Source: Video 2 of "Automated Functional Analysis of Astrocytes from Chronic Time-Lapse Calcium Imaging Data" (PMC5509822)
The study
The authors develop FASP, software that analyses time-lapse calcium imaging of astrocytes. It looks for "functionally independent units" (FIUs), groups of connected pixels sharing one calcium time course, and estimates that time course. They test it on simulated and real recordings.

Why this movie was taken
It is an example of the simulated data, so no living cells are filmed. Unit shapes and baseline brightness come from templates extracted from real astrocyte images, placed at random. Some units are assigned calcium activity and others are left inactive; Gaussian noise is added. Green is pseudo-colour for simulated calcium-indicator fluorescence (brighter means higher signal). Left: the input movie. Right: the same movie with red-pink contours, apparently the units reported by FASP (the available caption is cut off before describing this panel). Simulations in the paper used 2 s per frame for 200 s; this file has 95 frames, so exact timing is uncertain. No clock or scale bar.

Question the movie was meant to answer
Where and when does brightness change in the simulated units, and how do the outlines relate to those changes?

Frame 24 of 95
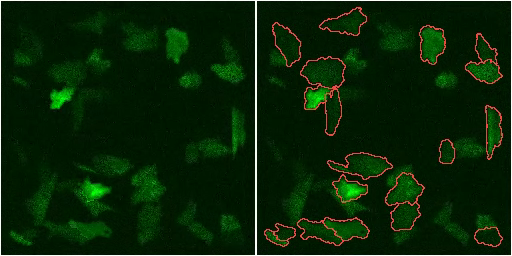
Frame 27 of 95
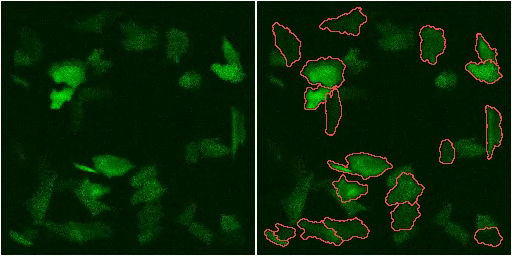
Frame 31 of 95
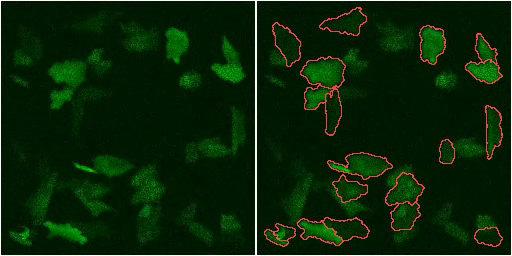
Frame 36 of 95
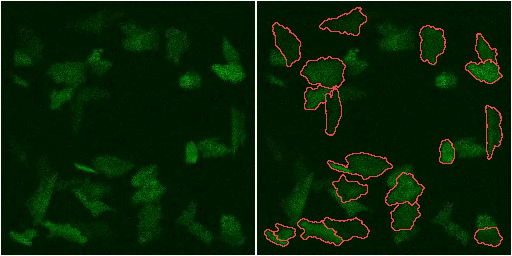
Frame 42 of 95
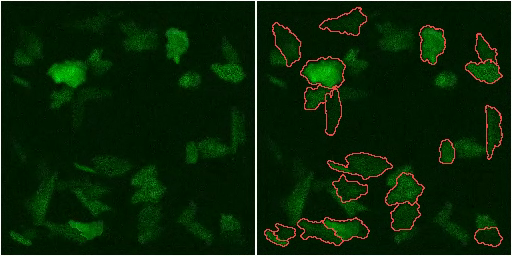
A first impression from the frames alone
One contour joins two domains that reverse firing order and decay differently, yet fire together both times. The oval leads the process by about a frame at frames 24-26. At 85-86 the process is bright alone, and the oval follows at 87-88 from the side away from the process. The process also outlasts the oval (frames 30-38). This suggests a merging error by FASP, but the only two clear rounds of each part coincide within about two frames. It could be two units merged because their traces happened to match, or one unit whose internal delay varies between events. The second option would conflict with the fixed routes seen elsewhere.

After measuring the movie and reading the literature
Software outline wrongly joins two simulated calcium units
In a simulated astrocyte movie, 1 of 19 software outlines encloses an oval and a thin strip that fade at different speeds and swap firing order, so they are almost certainly two separate units that the software merged.

Two decisive tests could not be run: overlaying the ground-truth map and rerunning the software with the events moved apart. What follows rests on the pixels and the paper's description of its simulation.

Nothing here is alive. The question is whether the software outlined computed units correctly. At the lower left, one closed outline encloses a broad oval and a thin strip touching its left end, with no line between them.

The first reader's description holds. Each part flashes twice. Fitted with the transient shape used to make the data, the strip has a decay constant of 4.16 frames and onsets at 24.7 and 84.1; the oval has 2.36 frames and onsets at 23.9 and 86.5. The oval leads by 0.8 frame the first time and trails by 2.4 the second. Each part is uniform inside, and the two meet at a sharp edge. Brightness-matched regions still differ.

This is 1 of 19 outlines. In the other 18, decay at opposite ends differs by a ratio of at most 1.16, and in the 16 with several events the lag varies by at most 0.62 frame; here the values are 1.76 and 2.28. A two-unit model fits far better than one unit, or one decay with a free delay (chi-squared 474, 7964 and 3166), although some misfit remains.

In the stated simulation, each unit has one decay constant, one list of onsets and one fixed delay per pixel. Two merged units is therefore the inference, at about 95%.

Why they were merged is untested. The traces correlate at 0.83 to 0.85, more than other adjacent outlined pairs. But only 2.2% of simulated independent two-event pairs match this well, so whether the match was chance or built in stays open. A rough copy of the software's membership score excludes the strip under the oval's own curve and makes it borderline only under a mixed curve.

There is no true repeat, because only this movie is synthetic. In Video 1, 3 of 26 testable outlines change the sign of their lag, which in at least two looks like changed wave direction in living cells.

The paper says most errors in its density tests came from adjacent, similar units, and Figure 9 shows a merge when one penalty is omitted. Figure 4, tied to this video, shows no error. I viewed all ten figures and the supplement and found no mention of this merge. It is one more instance of an error the authors declare.

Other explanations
(1) One unit whose internal delay varies, about 3%. For: one contour; timing is continuous across the neck in event 1 (24.63 and 24.71). Against: the generator uses a fixed delay and one eta; 16 of 16 other multi-event contours hold lag within 0.62 frame; with free delay but shared eta the fit is still far worse (chi2 3166 against 474). (2) Display, compression or brightness scaling, about 1%. Against: eta differs at matched peak brightness and the order swap does not depend on scaling. (3) Two contours drawn so that they look joined, about 1%. Against: connected interior, no dividing line. Separate question, whether the timing match was chance or built in: undecided. In a simulation of independent two-event pairs only 2.2% correlate this well, so chance is uncommon per pair but possible. Two distant pairs in the movie do as well (0.963 and 0.866). The authors made a correlated pair for Figure 9 (0.4).

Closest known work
PMC5509822 (opened, source) is the nearest: same kind of error stated and illustrated. Differs: in Figure 9 the penalty prevents the merge at correlation 0.4; here the pair correlates at about 0.83 and the displayed output is merged. Left as new: only this one instance in the demonstration movie. PMC11195029, astroCaST (opened at keywords): lists FASP as validated on synthetic data; nothing on this merge in the passages returned. PMC11030233 and PMC8239356: not opened, abstract openings only.

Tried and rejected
Corrected: my first report said three distant pairs score higher at best lag. One (0.904) was produced by trimming the movie's ends; on overlapping frames two remain. "Chance suffices" is also withdrawn: simulation gives 2.2% per pair. Video 1 sign changes are not counted as repeats, because real cells have no known generator and waves can change direction. The Eq. 12 copy is rough: compressed video, assumed lag window of 5 frames. Not run: ground-truth overlay, FASP rerun.

